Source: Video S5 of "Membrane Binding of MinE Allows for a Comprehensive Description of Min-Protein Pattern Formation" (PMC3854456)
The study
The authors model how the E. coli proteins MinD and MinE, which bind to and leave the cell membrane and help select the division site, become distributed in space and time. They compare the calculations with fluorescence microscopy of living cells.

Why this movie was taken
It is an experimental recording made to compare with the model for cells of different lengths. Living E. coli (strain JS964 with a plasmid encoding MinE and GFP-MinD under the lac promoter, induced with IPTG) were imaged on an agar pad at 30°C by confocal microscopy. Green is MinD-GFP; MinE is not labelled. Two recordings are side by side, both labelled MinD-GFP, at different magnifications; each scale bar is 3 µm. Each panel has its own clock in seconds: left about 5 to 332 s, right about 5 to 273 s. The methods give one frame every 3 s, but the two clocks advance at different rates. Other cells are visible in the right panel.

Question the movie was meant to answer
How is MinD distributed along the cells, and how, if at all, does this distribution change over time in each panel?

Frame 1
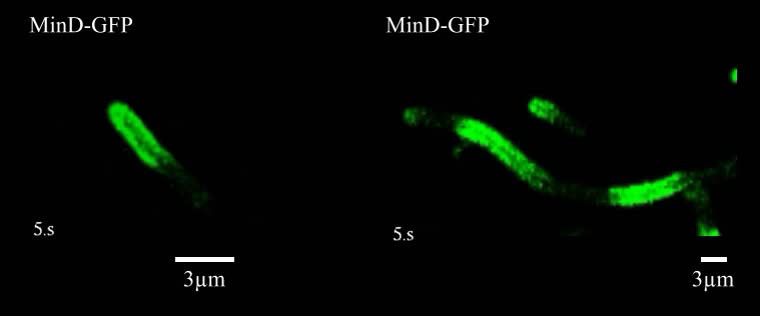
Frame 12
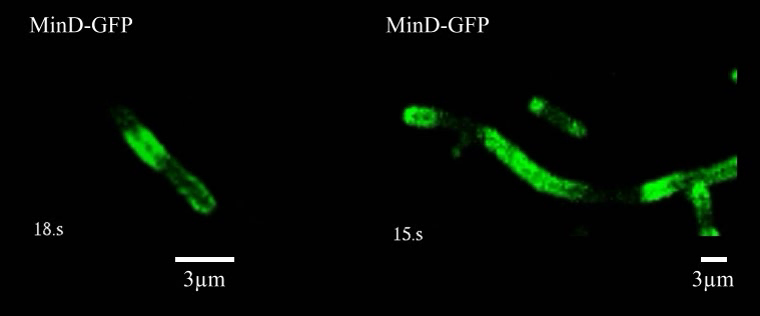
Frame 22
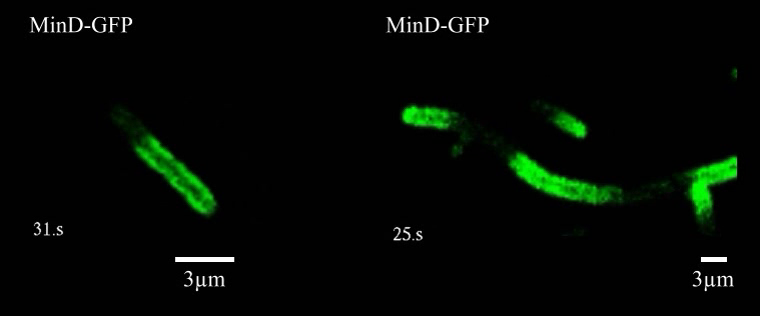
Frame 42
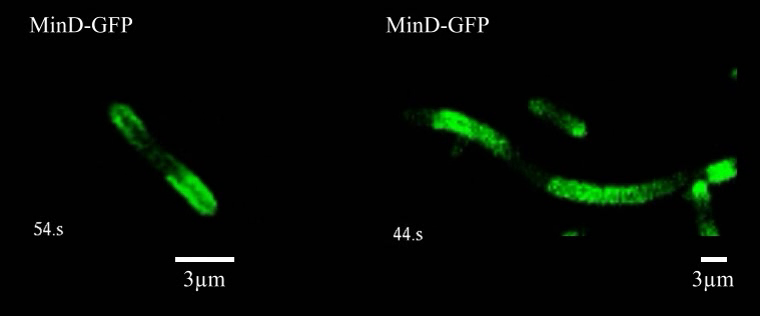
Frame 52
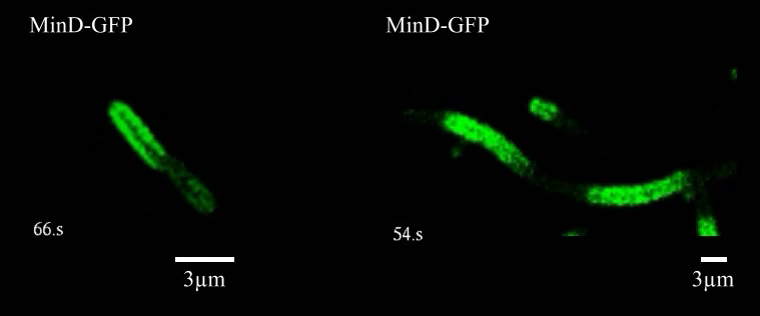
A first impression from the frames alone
Travelling and standing MinD patterns coexist in adjacent cells, and the left cell shows that length alone does not separate them. Seen: the short neighbour alternates between its ends with a midcell minimum (frames 12, 46, 76, 136, 159, 249), while zones in the adjacent filament move one way on the same pad. The left cell is short but shows a wave. Inference: cell-to-cell differences in the MinE:MinD ratio or total Min level from plasmid expression, or a different history, could select the pattern. The right scale bar is doubtful (bacteria there look nearly twice as wide), so the neighbour may really be only about 4 µm long; the left wave cell could then lie above a length threshold and the neighbour below it.

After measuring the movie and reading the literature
Short cell oscillates while long neighbour carries waves
On one agar pad, one short E. coli cell flips its MinD protein from end to end while the long filament beside it carries MinD waves one way; this is probably the known effect of cell length, because the scale bar that makes the short cell look as long as a wave-carrying cell is doubtful.

MinD in E. coli can jump between the cell ends (standing oscillation) or sweep along the cell (travelling wave). The first reader saw both in adjacent cells and suggested that length alone does not decide which occurs.

The tests that would settle the cause, raw calibration, many length-matched cells, labelled MinE and growth of single cells, cannot be run here. What follows rests on one standing cell and two travelling cells.

The observation holds. After removing repeated frames (107 distinct images), oscillation in the 1 of 1 fully visible short neighbour almost vanishes at midcell, each half has a nearly constant phase, and the ends anticorrelate at -0.95. Its travelling index is -0.03, where 0 is standing and 1 in magnitude a pure wave; the filament and left cell (2 of 2) give about -0.9. The left cell, degraded to the neighbour's pixel length and brightness, still gives -0.97. The same index gives -0.91 on the travelling model movie and -0.06 on the standing one, the latter over only 1.9 cycles.

The length claim needs the right scale bar, by which neighbour and left cell are both 7.3 um. That bar makes bacteria 1.6-2.0 um wide against 1.1 um on the left, and the wavelength 20 um against 6.8 um, while a later study measured 7.8 um with 20% variation. Other yardsticks put the neighbour at 2.4-4.9 um. They disagree twofold, and each assumes something unverified, but none reaches 7.3 um. The only length-matched pair is therefore unreliable, and length over width ranks the standing cell shortest (4.5 against 6.7).

The source paper already shows standing oscillation at 4.5 um, a wave at 6 um, and a growing cell that stands at 4.0 um and later travels. Evidence also runs against a pure length rule: the paper shows a standing wave at 8.5 um, and its model changes mode with protein level at fixed length. The neighbour is dimmer and slightly faster, as different Min levels might produce, but focus could explain the dimness and MinE is not labelled.

All seven figures and Text S1 were opened; none shows this neighbour. The nearest independent paper, PMC12263437, maps standing and travelling waves against MinD and MinE levels in living cells. Nothing new in kind remains.

Conclusion: a real coexistence of two known patterns in one field, most simply read as a length effect. Cause untested. Low interest, except as a warning about the right-hand scale bar.

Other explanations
1. Min level or MinE:MinD ratio is the main cause (about 18%). For: the neighbour is dimmer (54 against 84 grey levels) and slightly faster (23.1 against 25.1 images); model mode changes with concentration at 4.8 um (Fig. 5A); Fig. 1B (8.5 um standing) against Fig. 4B (6 um travelling) suggests that something besides length matters in this strain; PMC12263437 finds standing waves at high MinE/MinD. Against: dimness may be focus, MinE is unlabelled, and the only length-matched pair depends on the doubtful bar.
2. History near a mode boundary (about 5%): Fig. 4D shows one cell changing mode with growth; untestable in about 5 min.
3. Unresolved wave in the neighbour (about 2%): against, near-flat phases, midcell node, and the degraded left-cell control at -0.97. The late rise of the window index to +0.26 is a small departure in its favour.
4. Duplicate or spliced frames: excluded as the cause, since duplicates were removed and cells in the same images differ.

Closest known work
PMC3854456 (source, opened): both modes in this strain and their dependence on length and, in the model, protein levels; what is left is only that one standing and one travelling cell sit in the same field. PMC12263437 (opened), nearest independent paper: phase diagram in living E. coli with standing, travelling and mixed patterns, short cells limited to half a wavelength, wavelength 7.8 um; it used many cells with measured levels. PMC9177070 (opened): MinDE ratio and binding rates select the mode in artificial cells; says both modes occur in living cells regardless of geometry. PMC5217063 (abstract only): chamber geometry selects modes. Nothing new in kind is left.

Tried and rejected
Unresolved wave: rejected with the degraded left-cell control. Calibration by membrane rim spacing: failed, two rims are not resolved in the neighbour. A single corrected length: not possible, yardsticks give 2.4-4.9 um. Brightness as MinD level: not usable, focus uncontrolled. Cropped cell as a second standing example: not used. The first S1 reading by hue was poor (uneven amplitudes); repeated with red minus blue it still stands (-0.06), but over 1.9 cycles. A search for cell-to-cell Min variability found no usable earlier paper.

